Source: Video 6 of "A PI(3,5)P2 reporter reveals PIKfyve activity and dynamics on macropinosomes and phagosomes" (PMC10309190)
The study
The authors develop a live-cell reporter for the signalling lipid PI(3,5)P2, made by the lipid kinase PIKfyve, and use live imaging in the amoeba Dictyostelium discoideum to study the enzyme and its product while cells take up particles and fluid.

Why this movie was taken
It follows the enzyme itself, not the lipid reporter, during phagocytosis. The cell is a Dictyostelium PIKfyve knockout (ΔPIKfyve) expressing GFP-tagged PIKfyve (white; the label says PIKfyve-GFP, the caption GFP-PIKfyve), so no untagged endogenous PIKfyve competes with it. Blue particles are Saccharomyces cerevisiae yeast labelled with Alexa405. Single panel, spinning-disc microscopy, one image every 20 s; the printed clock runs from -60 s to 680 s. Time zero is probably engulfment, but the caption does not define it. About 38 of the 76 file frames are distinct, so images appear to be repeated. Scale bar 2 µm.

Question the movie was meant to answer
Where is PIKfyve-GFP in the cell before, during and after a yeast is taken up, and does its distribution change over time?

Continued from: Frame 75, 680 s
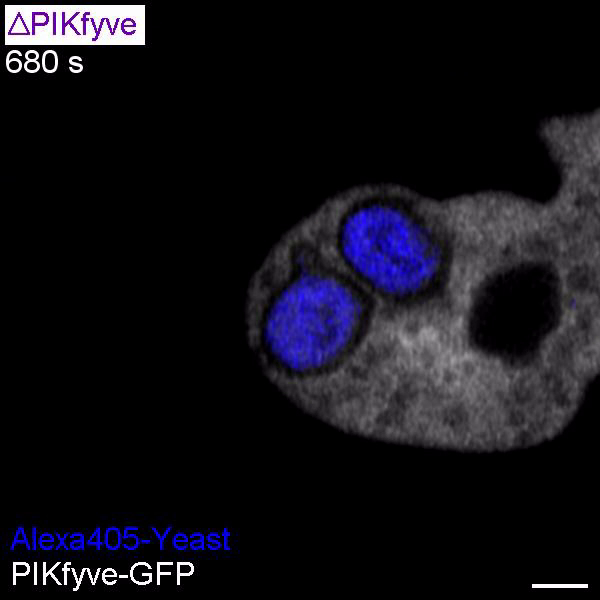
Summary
Dictyostelium seals a particle into a phagosome, then changes that membrane's lipids so that it can mature. PIKfyve makes PI(3,5)P2 from PI3P, and the tagged enzyme reports its location, not its activity. Before uptake (-60 s), PIKfyve is cytosolic, excluded from a large compartment that is probably the nucleus, and clustered beside it, probably on endosomes. The amoeba extends a cup around the first yeast by -20 s and surrounds it at 0 s, without a PIKfyve rim. A faint rim appears at 40 s and is sharp and nearly continuous at 60–80 s, about 1.5 times the nearby cytoplasm, probably through PI3P capturing cytosolic enzyme. It is patchy by 100 s, a weak remnant at 140–200 s and gone by 220–240 s. The second yeast, surrounded at about 100–140 s, gains only a weak, partial line from 160 s, which lasts until about 340 s. The phagosomes then draw together, reaching about 4 µm apart by 420 s without visible fusion. From 480 s the cell protrudes and then migrates, carrying them at its rear, while PIKfyve remains on the endosomal cluster behind the nucleus.

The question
PIKfyve is cytosolic and probably endosomal before uptake, shows no membrane rim on the open cup or at closure (-60 to 0 s), is recruited around the first phagosome (40–80 s), mostly lost by 100–140 s, and without a trace above background after about 200 s. No full rim returns by 680 s. Its distribution therefore changes, and recruitment is transient, in line with the 30–120 s window reported for this enzyme (PMC13143211). The movie answers this clearly for the first yeast and only partly in general: the second yeast supports the delay but shows a weaker, longer line. Overall dimming may include bleaching, but the rim faded relative to nearby cytoplasm. One plane cannot fix sealing time or exclude faint residual enzyme, and PI(3,5)P2 itself is not shown.

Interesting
1. The two phagosomes in one cell recruited PIKfyve unequally: a bright rim for about a minute on the first, a weak line for about 3 min on the second. The second may have had less PI3P or competed for enzyme, but focus or slow sealing could explain it. The difference is moderately certain, its cause unknown. Test: volumetric imaging of many sequential uptakes with a PI3P reporter.

2. The first phagosome kept a funnel holding yeast dye from 60 to 680 s, turning with it; a pocket is already there soon after closure. Yeast material, perhaps a bud remnant, may tent the membrane; a trapped membrane tubule is possible. Its persistence is fairly certain, its nature is not. Test: a membrane marker with a cell-wall stain, and smooth beads as control.

3. PIKfyve left the first phagosome within minutes, although PI3P persists on Dictyostelium phagosomes for at least 50 min (PMC13143211). PI3P may thus help to recruit the enzyme without being enough to hold it; its own activity, or fusion with other compartments, might release it. The departure is fairly certain, its cause is not. Test: image PIKfyve and a PI3P probe together, comparing active enzyme, kinase-dead enzyme and the isolated FYVE domain.

